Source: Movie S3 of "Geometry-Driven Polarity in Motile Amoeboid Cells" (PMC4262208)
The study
The authors put starved Dictyostelium discoideum cells (about 3 h in phosphate buffer) into narrow channels made of PDMS on a glass coverslip, film how they move between the side walls, and compare this with movement on open surfaces and with a computer model. No chemical gradient is imposed. A gentle flow of buffer supplies fresh medium and oxygen.

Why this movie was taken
It is part of the tests of what cells do when they meet another cell inside a channel. It is a bright-field recording without fluorescent markers; cells are presumably wild-type AX2 (strain not stated for this movie). Two horizontal channels are in view, one above the other; the caption points to the bottom one. Channels are probably the 10 µm wide, 20 µm high type (width not stated for this movie). The printed clock runs from 0 to 93 min in 478 frames, about 12 s apart; the methods give one frame per 10 s. No scale bar.

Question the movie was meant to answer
How do cells move along the channel, and what happens to the position, shape and direction of each cell if two meet?

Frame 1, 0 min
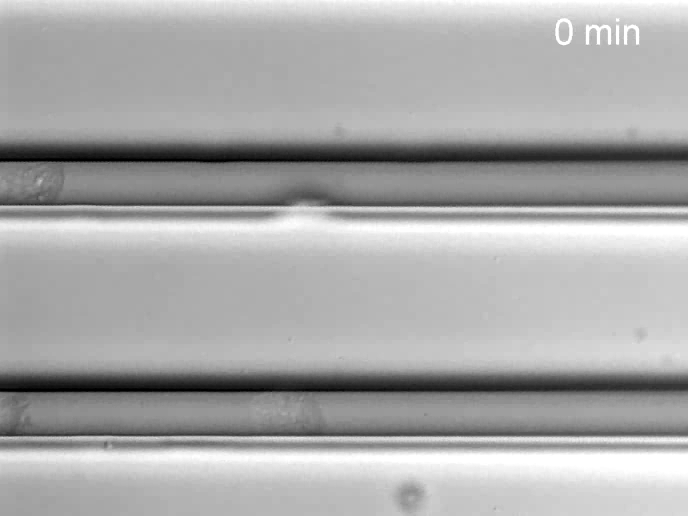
Starved Dictyostelium amoebae crawl by polymerizing a branched actin network behind the membrane at the front, while myosin II contracts the rear and sides. After about 3 h without food, cells are usually starting the developmental programme that makes them more polarized and responsive to cAMP. No gradient is imposed here, so direction should come mainly from each cell's own front-rear polarity, although neighbours may secrete cAMP and the buffer flow could add a mild bias. In other work, actin waves and protrusions in confined cells push against the walls, and adhesion there gives traction. The channel leaves a cell little choice but to advance, stop or reverse, so a meeting tests whether contact resets polarity or whether cells can squeeze past each other.

At the start, the lower channel holds two separate cells, one only partly in view at the left end and one further along, with about three cell lengths of open channel between them. The whole cell spans nearly wall to wall, its granular cytoplasm giving the contrast, so it is probably touching both sides. The upper channel also holds two cells. A vesicle-rich one spans the channel and presents a smooth, rounded end to the open space, while a second, partly out of focus, lies as a low dome on one wall without reaching the other. No cells touch yet, and one frame cannot show which way any of them is moving.

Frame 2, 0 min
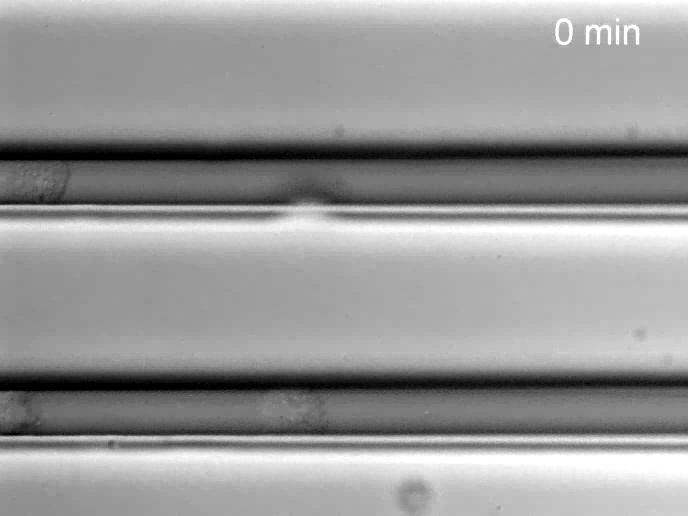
Two cells have begun to reach into open channel, so their exposed ends are probably leading edges where actin polymerization pushes the membrane outward. In under a minute, the upper cell's free end and the visible end of the left-hand cell in the lower channel each advanced by a fraction of the channel width. If the channels are 10 µm wide, that is 1 to 2 µm, within the usual range for Dictyostelium crawling. The upper cell's end also became blunter and now fills the space between the walls, as expected if its front is spreading against both sides.

The second cell in the lower channel drew in the end facing its neighbour while its far end barely moved. This could be myosin II-driven rear retraction, which would make both lower cells face the same way, but its outline is faint and the shift small. The gap between them is nearly unchanged. A shared push from the buffer flow cannot yet be excluded.

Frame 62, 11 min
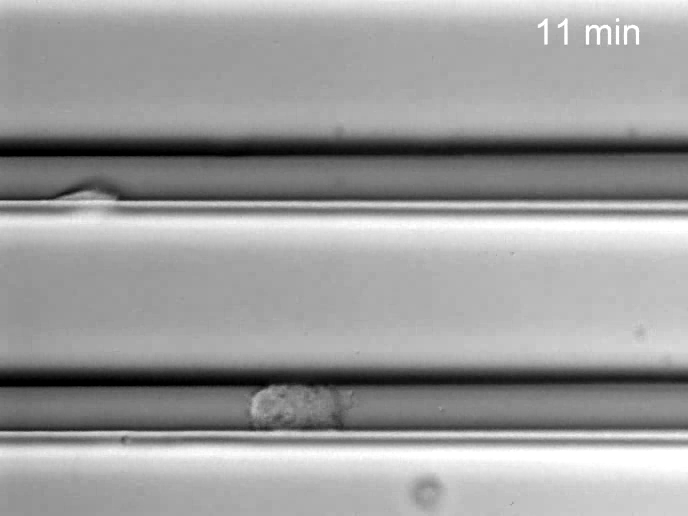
The left-hand cell in the lower channel keeps its polarity through the meeting. It crawls in fully at about 6 µm/min (if the channel is 10 µm wide) and reaches its neighbour, which has crept 2 to 3 µm toward it, so they probably met front to front. By about 7 min their membranes abut across the channel. For the next few minutes the far side of the pair gains no ground, so the incoming front is held up, but the incoming cell's rear still closes in at about 5.5 µm/min. The joint outline shrinks from roughly 35 µm to 15 µm, less than the incoming cell's own length of about 23 µm. Two cells can share so short a stretch if they overlap in depth, one sliding above or below the other in the tall channel; fusion is unlikely. A faint ruffled fringe now extends ahead of the pair, but its owner is unclear.

In the upper channel, the dome-shaped cell crawls steadily along its wall at about 4 µm/min in the opposite direction, so one-sided adhesion seems to give enough traction and a shared push by flow is unlikely. The vesicle-rich cell withdrew from view, so its earlier advance was brief, and the lower cells' suggested common direction did not hold.

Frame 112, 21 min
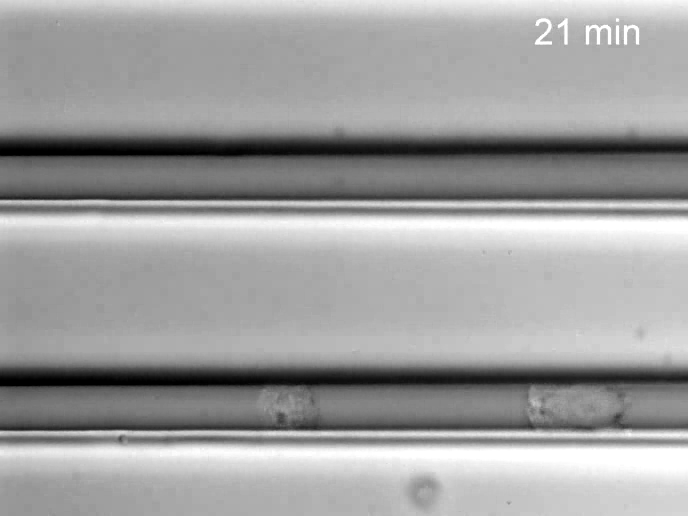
The incoming cell has almost certainly passed its neighbour without losing polarity. Two separate cells emerge from the overlap by 13 min, ruling out lasting fusion. One travels on at about 6 µm/min (if the channel is 10 µm wide), continuing the incoming cell's direction and pace, while the other stays near the meeting place. Size identifies them: the incoming cell was about 23 to 25 µm long and its neighbour about 15 µm, and the cell that leaves is about 25 µm long while the one left behind is about 15 µm. The large round vesicle that lay at the incoming cell's rear also reappears at the leaver's rear; in other work the contractile vacuole moves to the rear of migrating cells (PMC9344532). An exchange of identities after a rebound would need both cells to swap these features. The fringe seen at 11 min most likely belonged to the traveller: its ruffled front changes from pointed to notched with prongs along both walls, probably as actin protrusion shifts between mid-channel and walls.

The cell left behind stays short and spans the channel, showing little net polarity.

In the upper channel, the wall-bound cell briefly extends a protrusion into the lumen at 15 min, then leaves along the same wall by about 18 min, so it did not need the opposite wall to move.

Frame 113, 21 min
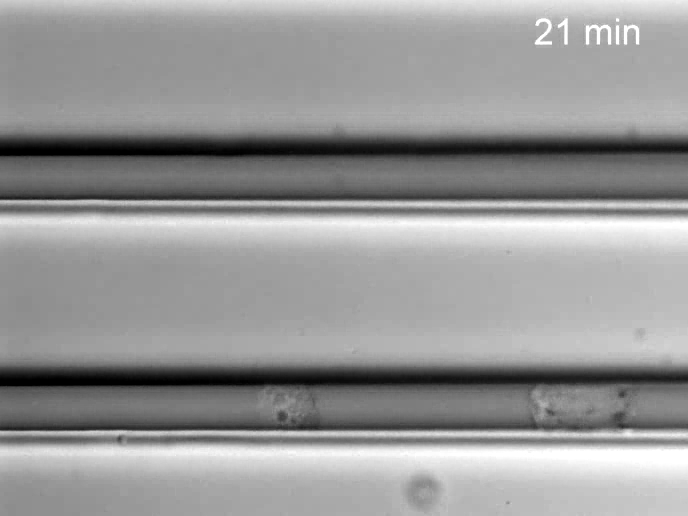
The traveller in the lower channel keeps its polarity after the meeting, since its front is still probing forward within this interval of under a minute. Its leading edge has gained perhaps 1 to 2 µm (if the channel is 10 µm wide) and its rear has followed by less, so the cell is slightly longer. That fits actin protrusion running briefly ahead of myosin II-driven retraction, but the step is too small to count as a separate phase. The cell still spans the channel, with dark, uneven texture just behind its front that could be membrane folds or thickness differences.

The other cell has not moved and shows no new front. A round vesicle inside it has a clearer outline, perhaps a contractile vacuole filling, though a small focus shift would look the same. With the neighbour several cell widths away and contact long over, its lack of movement is not explained by being blocked. The upper channel stays empty.

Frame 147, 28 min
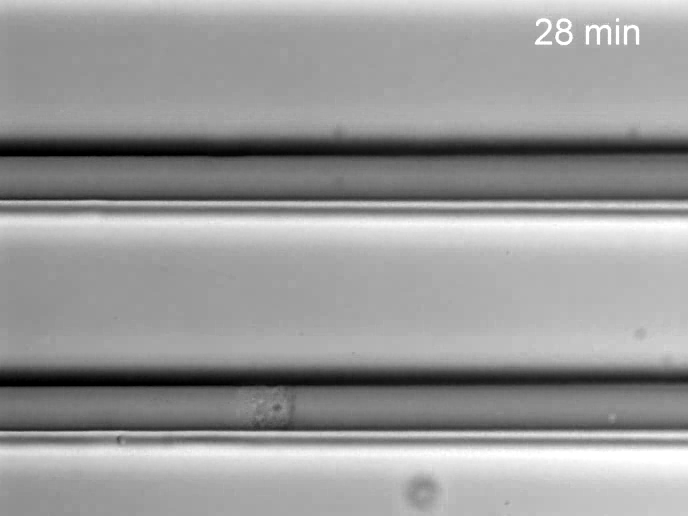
The two cells now move apart, so the meeting has not imposed a common direction. The traveller leaves the field at a steady 6 µm/min or so (if the channel is 10 µm wide), matching its pace before contact. Its rear stays smooth and wall-to-wall as it advances, consistent with continuous myosin II-driven retraction keeping up with actin growth at the front. A round vesicle near the rear changes in size and clarity, perhaps a contractile vacuole filling and emptying.

The cell left behind now takes a slow step of its own: it creeps about 5 to 6 µm away from the traveller, mostly between about 24 and 27 min, with both ends shifting by the same amount. Protrusion at the new front and retraction at the new rear are therefore matched, though far slower than in the traveller. Its front looks faint and its rear dark, but the traveller's front is dark on that same side, so this shading comes from the optics and does not show which end is protruding. The cell had crept in this direction before contact too, which would fit a retained polarity, although it showed little bias in between. The opposite movements again argue against flow carrying the cells.

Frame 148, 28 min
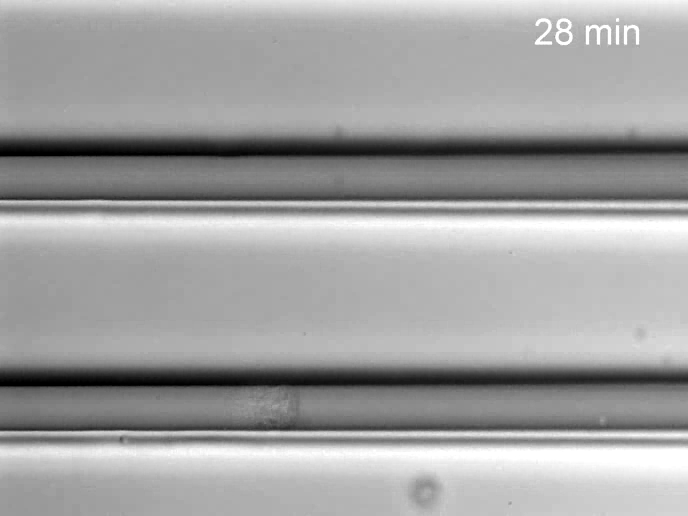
The cell left behind in the lower channel stays in place over this interval of under a minute. Its trailing edge, facing the way the traveller left, has not moved once the slight drift of the whole view is allowed for. Its faint opposite side may reach about 1 µm further (if the channel is 10 µm wide). That would fit a thin, actin-driven protrusion ahead of a rear that has not yet contracted, but the margin is too diffuse to call this a real step.

The distinct dark vesicle is no longer visible, and the cytoplasm looks more finely granular. A contractile vacuole could have discharged its water, which in other work takes only seconds, but focus has also shifted slightly, so the vesicle may simply have left the focal plane.

The upper channel remains empty and the traveller is out of view, so nothing new tests the passing interpretation.

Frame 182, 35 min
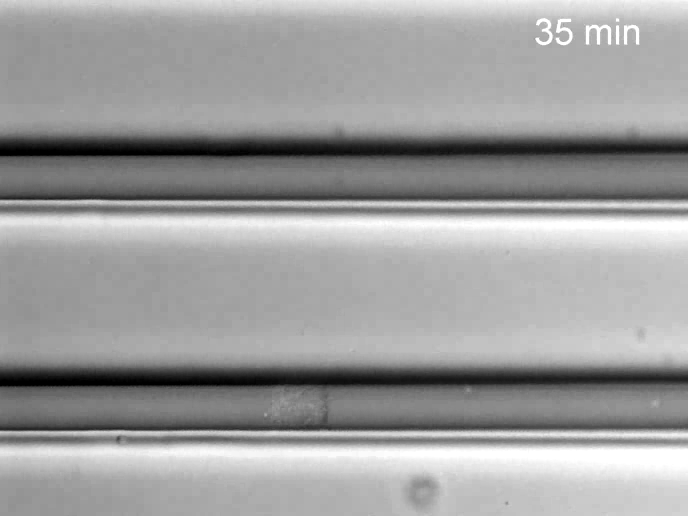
The cell left behind in the lower channel reverses its polarity without any visible contact and now creeps the way the traveller went. It covers about 7 to 8 µm in 7 min (if the channel is 10 µm wide), far slower than the traveller. Its formerly trailing side becomes the front, rounded and ruffled by 33 to 34 min, then straighter across the channel, as expected if actin polymerization has switched ends. The opposite side draws in by about as much, quickest at 32 to 34 min, probably through myosin II contraction at the new rear. The cell is most compact at 34 min, then appears longer again.

Round vesicles reappear and the largest lies near the new rear from 31 to 34 min, then is lost from view; contractile vacuole discharge or a focus shift could explain this.

The trigger may be spontaneous, or cAMP from the departed cell. Because this cell can reverse alone, the direction in which it creeps says little about what the meeting did to its polarity.

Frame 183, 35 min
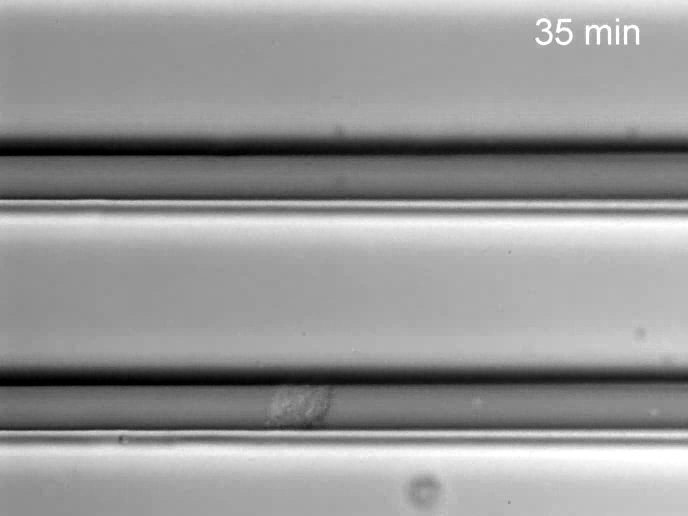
The cell in the lower channel keeps its new polarity but now extends its front unevenly, so the leading edge that ran straight across the channel has become slanted. After allowing for the slight drift of the view, the front has gained about 1 µm along one wall (if the channel is 10 µm wide) and has stayed put or drawn back slightly along the other. Actin polymerization is probably shifting toward one wall while the opposite corner retracts, a smaller version of the traveller's changing front. The faint rear has hardly moved, so this is a change of front shape rather than a clear step forward. Streaky texture behind the front may be membrane folds.

Two small particles further along the channel, if they are the same ones, have shifted slightly and not in a common direction along it. Flow there must be weak, which makes it an unlikely cause of the earlier reversal.

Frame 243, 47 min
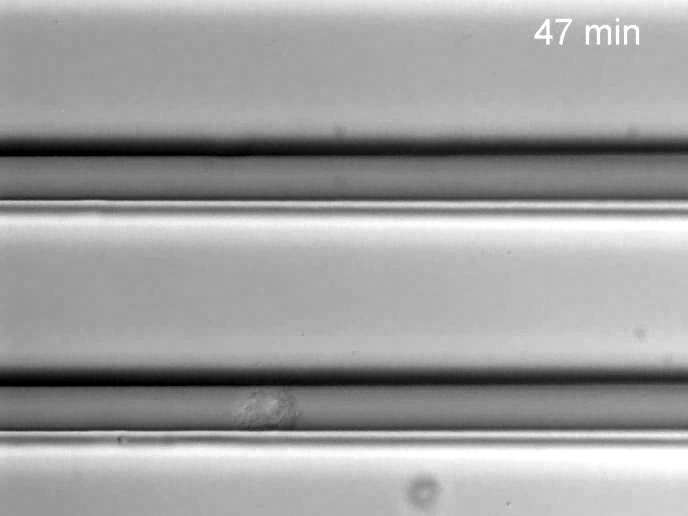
The remaining cell reverses polarity a second time, again with no neighbour in view, and now creeps away from where the traveller went. Its move toward the traveller was therefore brief, and the slanted edge at 35 min, read earlier as a front keeping its polarity, was probably already losing it. The old front withdraws by 37 min, while the opposite end advances about 8 to 9 µm by 45 min (if the channel is 10 µm wide), then stalls or slips back slightly. At under 1 µm/min, the cell probably has only weak polarity, with actin-rich fronts at either end competing and neither dominating for long. Repeated switching favours spontaneous reversals over steady attraction to the departed cell, though fluctuating cAMP is possible.

A dark round vesicle is distinct at 37 min in what had been the rear half; by 45 min vesicles lie toward the new rear. That would fit contractile vacuoles re-forming behind the nascent front, although focus also affects their visibility.

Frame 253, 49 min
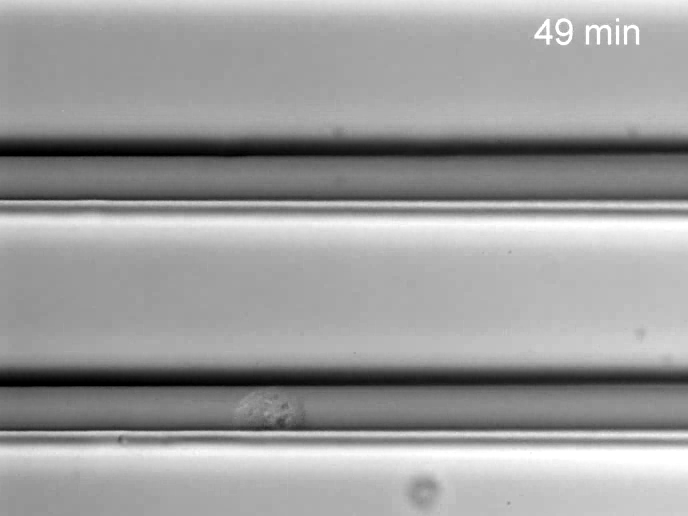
The remaining cell in the lower channel stalls with weak polarity rather than continuing away from the traveller's path. Within the first half-minute, its recent front reaches perhaps 1 to 1.5 µm further (if the channel is 10 µm wide), then withdraws by 48 min. The end facing the way the traveller went gains about 1 to 2 µm and largely holds it. This fits actin growth competing at both ends, with myosin II probably retracting whichever protrusion fails to anchor, but the steps are too small to call a third reversal.

The cell's outline becomes more dome-shaped, broad along one wall and rounded toward the other, so it may be shifting its adhesion to one side.

Dark, round vesicles become distinct at 48 min in the half facing the traveller's path and persist. They may be contractile vacuoles filling, although focus could contribute. Since that end is now gaining ground, vesicle position alone is a poor guide to which end is the rear. The upper channel stays empty.

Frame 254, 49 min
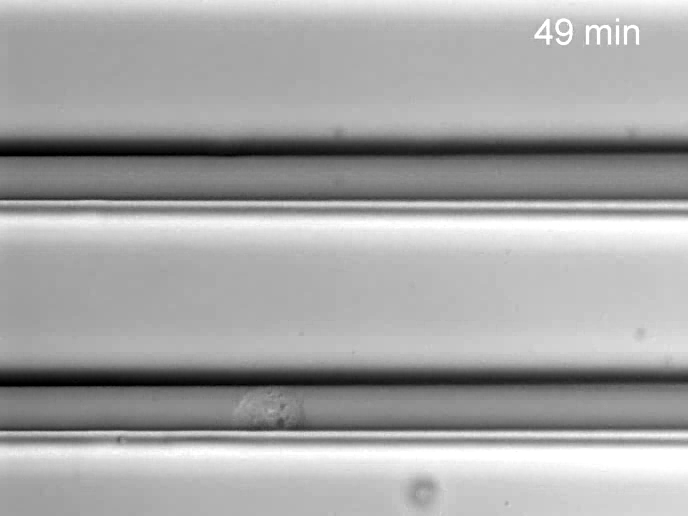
The remaining cell in the lower channel stays stalled, with neither end winning. Once the slight drift of the whole view is allowed for, both ends have held their positions to within a fraction of a micrometre (if the channel is 10 µm wide) over this interval of under a minute. The small gain toward the traveller's path therefore neither grows into a step nor collapses, which fits weak, balanced protrusive activity at both ends better than a third reversal.

The cell keeps its dome shape, broad along one wall and rounded toward the other, so adhesion may still be stronger on the broad side. Inside, the cytoplasm is not at rest: the dark vesicles in the half facing the traveller's path look rearranged, with a distinct round one now close to the broad side's wall. Cytoplasmic movement or contractile vacuole filling could explain this, as could a small focus change. Both channels are otherwise empty of cells, so contact is not what holds this cell in place.

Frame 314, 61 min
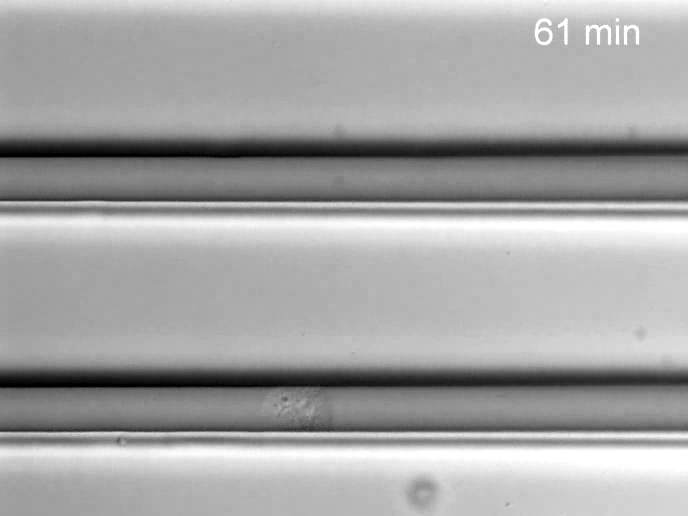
The remaining cell in the lower channel reverses a third time, again without a neighbour, and moves about 6 µm toward the traveller's path (if the channel is 10 µm wide). It advances in steps. By 53 min its rear draws in about twice as far as its front advances, leaving the cell compact, as expected if myosin II contracts an end that has lost its grip. The front then barely gains until 57 min, while the rear relaxes slightly outward.

By 59 min both ends have shifted 4 to 5 µm and a thin spike, probably actin-driven, projects from the front. By 61 min the spike is gone and both ends have moved partly back, especially the rear. Adhesion probably did not hold the whole gain, or the rear re-protruded.

The dome seen at 49 min is lost, so its broad-sided contact was not lasting. Dark vesicles lie in the new rear half at 53 and 61 min but are indistinct between, perhaps contractile vacuoles cycling or moving out of focus.

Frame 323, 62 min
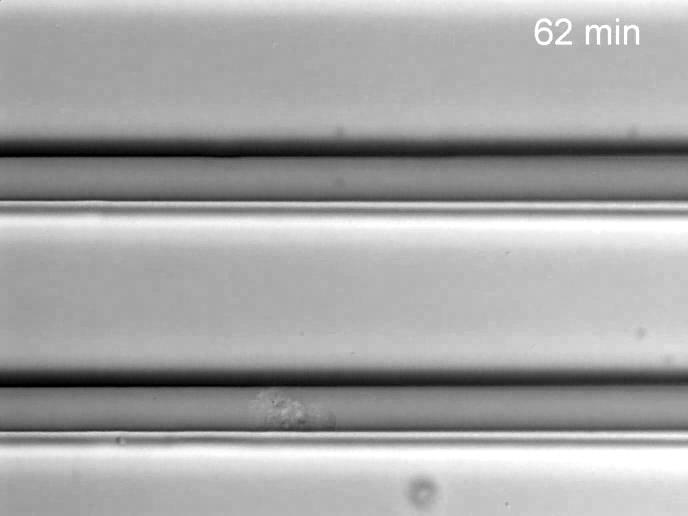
The remaining cell in the lower channel is probably beginning another reversal. Its rear has turned into a protruding end, growing about 3 µm away from the traveller's path (if the channel is 10 µm wide). The extension builds up mostly over the last minute, and the new end is broad and rounded against one wall, as expected where actin polymerization is pushing.

The old front has not let go: its tip stays in place along the opposite wall, while the rest of that end draws back and narrows into a faint lobe. The cell is therefore longer and slanted across the channel. Myosin II may be retracting the old front while remaining adhesion holds its tip, so this is not yet net movement of the whole cell. The continuing growth favours re-protrusion over slippage as the cause of the rear's shift by 61 min.

The dark vesicles have become indistinct, through contractile vacuole discharge or a focus change. No neighbour is in view, so again contact is not the trigger.

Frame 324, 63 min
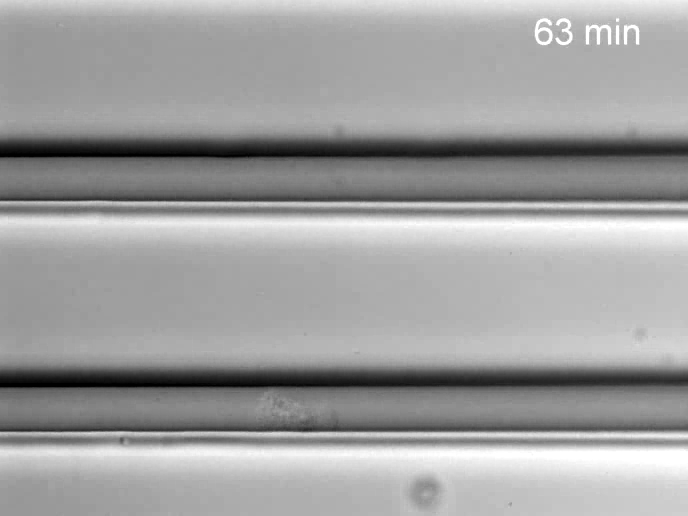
The cell left behind in the lower channel has not turned its new protrusion into a step over this interval of under a minute, so the reversal suggested at 62 min is still only an attempt. Once the slight drift of the view is allowed for, the end pointing away from the traveller's path has stopped growing and may have drawn back by just under 1 µm (if the channel is 10 µm wide), close to what its diffuse margin can resolve. Actin growth there has probably paused.

The old front's tip holds its place along the opposite wall, and the cell stays stretched obliquely between the two walls. Adhesion at that tip could be resisting retraction, leaving neither end free to lead.

Dark granules now show between the cell body and the faint lobe, beside the wall that the old tip touches. Vesicles may have moved or refilled there, but the focus has changed too, so this says little about the contractile vacuole.

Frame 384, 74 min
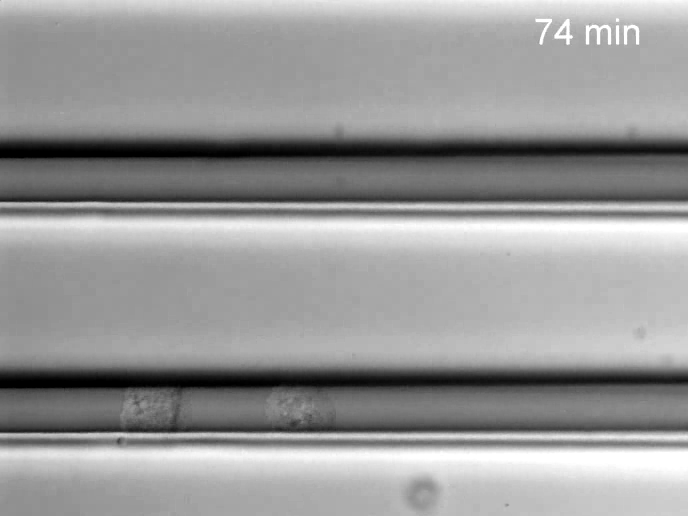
A second cell enters the lower channel at about 67 min from the end the first traveller came from, so another meeting is being set up. Its front advances at nearly 6 µm/min (if the channel is 10 µm wide), close to the first traveller's pace, which fits a stable polarity. It stays compact and wall-to-wall, but its leading edge is not fixed in shape: it repeatedly runs ahead by a few micrometres along one wall, as at 70 and 74 min, then evens out across the channel as the rest catches up. Actin protrusion probably shifts between the walls and mid-channel, as in the first traveller's changing front.

The resident cell first completes the attempt of 62 min: by 67 min its old front's tip lets go and draws in about 5 µm, so the adhesion suspected there was temporary. By 72 min it has switched again, shifting both ends 4 to 5 µm away from the newcomer. By 74 min its rear has crept partly back.

The cells are still about 19 µm apart, so touch did not cause this switch. A secreted signal is possible, but the earlier lone reversals make spontaneous switching sufficient.

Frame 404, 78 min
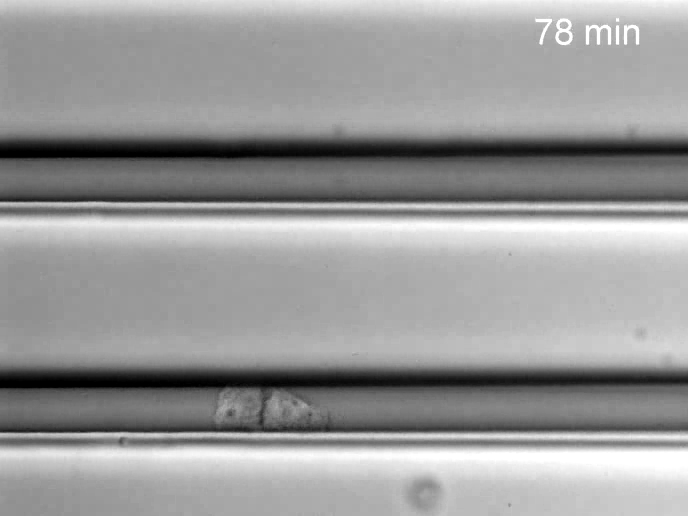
The newcomer keeps its polarity and crawls into the resident, giving a second contact. Its leading edge covers about 18 µm at 4 to 5 µm/min (if the channel is 10 µm wide), still alternating between straight and slanted. By about 78 min the two membranes meet at a dark boundary across the channel. No overlap is obvious yet, but the first meeting also looked like this before one outline was lost, so blocking cannot be concluded.

After contact the newcomer's rear draws in faster than its front advances, leaving it compact; myosin II probably keeps contracting while the front meets resistance. The boundary still moves forward by about 3 µm in under a minute, and the resident shortens as its contacted side yields, either pushed back or retracting.

The resident does not run ahead, so its move away at 72 min has stalled. Its far end had already narrowed to a slant along one wall at 77 min, while a gap was still visible, so contact alone does not explain that shape. Dark vesicles in both cells may be contractile vacuoles.

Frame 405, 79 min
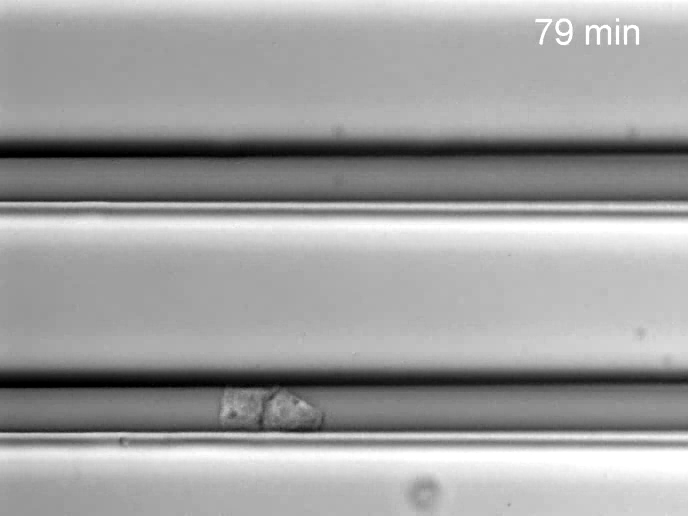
The newcomer keeps pushing after contact and seems to be working its way forward along one wall, where the resident gives way. The boundary between them was nearly straight across the channel. It now bends forward by about 2 µm at that wall (if the channel is 10 µm wide), while its other end stays put or yields slightly backward. The newcomer's rear draws in a further 1 to 1.5 µm, as expected if myosin II keeps contracting and cytoplasm moves into the advancing corner.

The resident tapers away from the same wall, leaving open space ahead of the newcomer's corner. Its faint far lobe draws back about 1 µm into a clearer, rounded end against the opposite wall, so it is not fleeing. Adhesion there may be holding it.

This could be the start of side-by-side passing, unlike the overlap in depth suspected at the first meeting. However, the resident's withdrawal alone could also bend the boundary, and neither cell has yet passed.

